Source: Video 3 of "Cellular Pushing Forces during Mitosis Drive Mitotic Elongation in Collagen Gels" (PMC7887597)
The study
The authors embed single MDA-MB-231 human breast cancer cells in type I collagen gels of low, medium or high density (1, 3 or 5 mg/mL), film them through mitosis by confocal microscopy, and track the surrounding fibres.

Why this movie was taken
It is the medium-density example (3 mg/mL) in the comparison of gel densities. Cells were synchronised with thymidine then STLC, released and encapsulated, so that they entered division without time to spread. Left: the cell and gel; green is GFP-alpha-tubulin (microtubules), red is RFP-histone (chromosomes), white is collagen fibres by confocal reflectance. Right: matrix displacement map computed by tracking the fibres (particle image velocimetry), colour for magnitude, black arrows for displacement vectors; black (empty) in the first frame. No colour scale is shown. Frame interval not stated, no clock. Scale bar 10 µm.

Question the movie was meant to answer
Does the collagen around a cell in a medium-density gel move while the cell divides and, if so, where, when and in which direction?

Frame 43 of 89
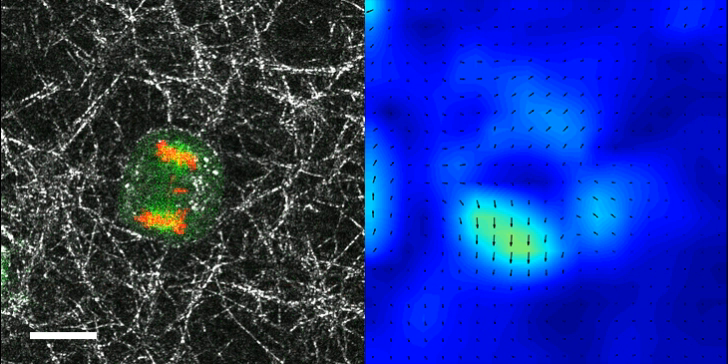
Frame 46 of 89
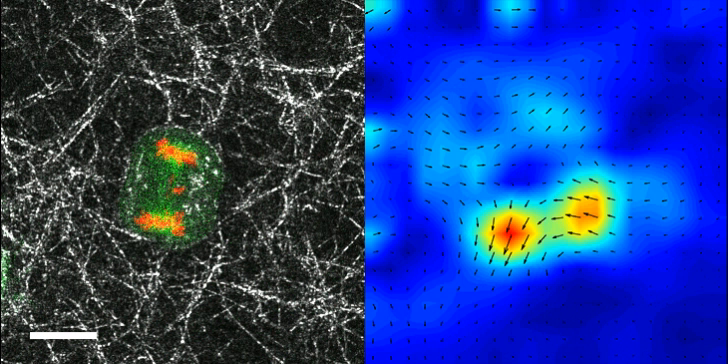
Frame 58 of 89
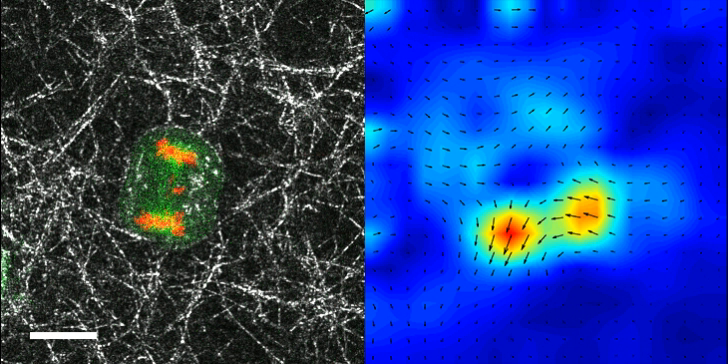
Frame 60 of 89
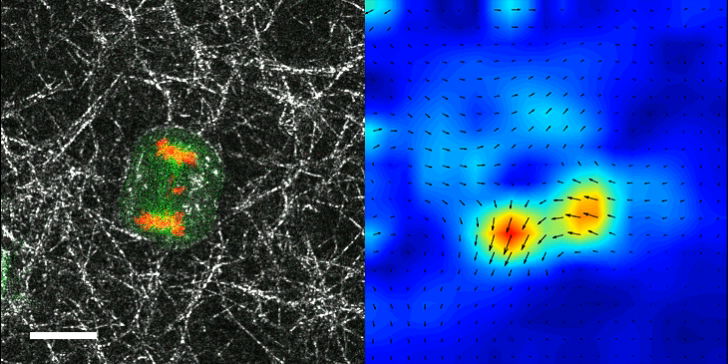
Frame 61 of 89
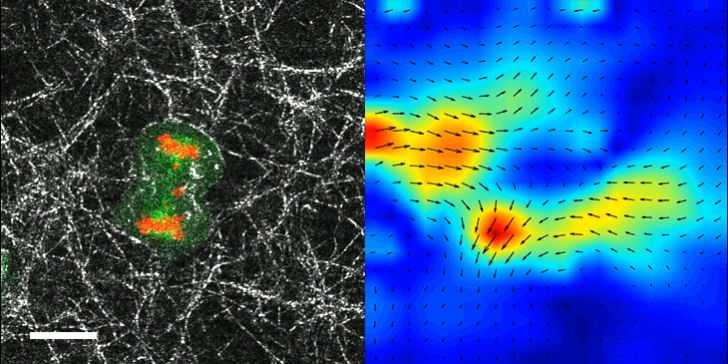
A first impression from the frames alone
Inward pull on collagen is one-sided before furrowing, then the opposite flank catches up. Seen: at frame 46 inward displacement is strong on the right flank (about 0.2 µm in fibres outside the cell) and weak on the left (about 0.1 µm). No clear furrow is visible. At frame 61, when both sides indent, the left flank rises sharply to at least 0.3 µm and spreads outward, and the right-hand pull becomes broader. Established: cytokinetic rings can close asymmetrically, and contractile signals can start before visible ingression. Inference: equatorial contraction may load attached fibres before the furrow is visible, one side at a time. Alternatives are cell drift, passive narrowing as the cell elongates, uneven fibre attachment or a furrow outside this plane. The right-hand peak also lies close to the cell margin.

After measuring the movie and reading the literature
Collagen drawn inward unevenly beside one dividing cell
In one dividing cancer cell, collagen on both sides of the middle moved inwards by about a third of a micrometre, with a small early lead on the right and a larger later step on the left; the cause of the unevenness is not shown.

A cell dividing in collagen lengthens and pinches, and the paper reports that fibres beside its middle move inward. The first reader saw this begin on one side. I asked whether the order is real and whether it repeats.

The claim's decisive tests were unavailable: there is no contractility marker, no second focal plane and no per-flank inhibitor data for this cell. The movie has only six time points.

Seen in this one cell, after masking it and removing drift: by frame 46 the right flank had moved inward 0.20 µm and the left 0.10 µm, a difference that excludes zero. By frame 61 both had moved about 0.34 µm, because the left made the larger step (0.24 against 0.15 µm). The left-hand step held in 36 of 36 settings. The right-hand lead did not: in a narrow sector farther from the margin it almost vanished. It arose mainly between frames 16 and 31, and from 31 to 46 both sides moved alike.

The bright right-hand spot in the authors' frame-46 map lies where the metaphase cell had been and should not be read as collagen pulled 0.46 µm. No clear furrow exists at frame 46, but the equator is already 14% narrower and dented on the right.

The full sequence appears in 0 of 4 other movies. Video 4 alone has a small early lead; Video 1 has none established, Video 5 has no inward motion, and Video 6 is unusable. Video 5 is informative because the same tracking detects its polar pushing (0.12-0.18 µm).

I first thought the flank whose edge withdraws first leads the fibres. That fails: no movie shows a significant correlation, and here a 2.45 µm edge difference at frame 61 accompanies equal fibre motion.

The cause of the inequality is therefore untested. Ring pull on attached fibres is weakened by the reported voids and weak mitotic adhesion to collagen I in HeLa cells, although blebbistatin lowers overall deformation. Return flow from the poles is the authors' view, yet flank motion here is at least as large as the polar motion I could measure in this plane; the mask hides fibres nearest the poles. Uneven fibre connections, cell shift and small tracking errors together are the likeliest account, by inference.

Fig. S4A shows this same cell; the nearest paper is the source itself. Only the order of the two flanks is new, in a single cell. Fast 3D fibre imaging with a myosin or anillin marker in many cells would decide.

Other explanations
1. Equatorial contraction pulling attached fibres, right side first (about 10%). For: vertebrate furrowing starts as contraction of an equatorial network; unilateral furrowing is known; slight right dent at frame 46; blebbistatin lowers lateral contraction and maximum matrix deformation (Fig. 4C-E), though not split by flank. Against: the authors report voids beside the ring and reject ring pull; a gap is visible beside the right furrow at frame 61; mitotic HeLa cells adhere negligibly to collagen I; in Video 5 the edge retracts up to 4.2 µm without inward fibre motion, while the same tracking finds polar motion of 0.12-0.18 µm. Video 5 is a different, remodelled gel.

2. Return flow from polar pushing, unequal because the mesh is uneven (about 17%). For: authors' explanation and simulation. Against: at frame 46 flanks move 0.18 / 0.10 µm and poles 0.10-0.13 µm, at frame 61 0.34 / 0.31 against 0.11 / 0.20 µm; Video 5 has polar pushing without inward flank motion. Limits: the mask removes fibres nearest the poles, the authors' own map has a lower peak as strong as the right one (0.459 vs 0.452 µm), and out-of-plane motion is unseen.

3. Residual drift, cell-edge contamination or focus for the whole inequality (about 13%). For: authors' right peak in vacated ground, region-dependent lead, 0.05 µm sensitivity; 26 intervals were inspected in main plus Videos 1, 4 and 5, so one or two could exclude zero by chance. Against: left increase in 36 of 36 settings; translation cannot make both flanks move inward.

4. Off-plane furrow at frame 46: not testable, one plane.

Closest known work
Nearest: PMC7887597 (source, opened): same inward motion and these maps; does not analyse side or order. What is left as new is only the order of the two flanks in one cell.
PMC4872764 (opened): MDA-MB-231 and HT1080 in 3D collagen, no significant matrix traction during mitosis; mentions 3T3 cells in fibrin pulling through retained protrusions. No one-sided inward motion reported in the passages read.
PMC12013513 (opened): unilateral ring ingression in the C. elegans zygote; one-sided order, no matrix.
PMC5673306 (opened in part): equatorial network contraction starts vertebrate furrowing; no matrix.
PMC10104879 (opened): mitotic HeLa cells adhere negligibly to collagen I.
PMC3742740 (abstract only): furrow integrin adhesion needed in cells plated on fibronectin.

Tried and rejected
Rejected by test: edge lead as predictor of fibre lead (same sign in 5/5 points here, 4/9 in Video 1, 5/7 in Video 4, 1/3 non-zero in Video 5; no significant correlation); Video 1 at its eighth step has fibres leading on the flank whose edge lags. Rejected: authors' right peak as fibre motion; frame-46 lead as independent of region. Loss of cell volume, named in my first version, is unsupported (Fig. 4B). Segmentation in a check failed and was replaced; a check gave no output. Video 5 absence was first reported without a positive control; a check supplies it. Not run: marker, 3D and inhibitor tests. Literature searches cover open PubMed Central titles and abstracts only.

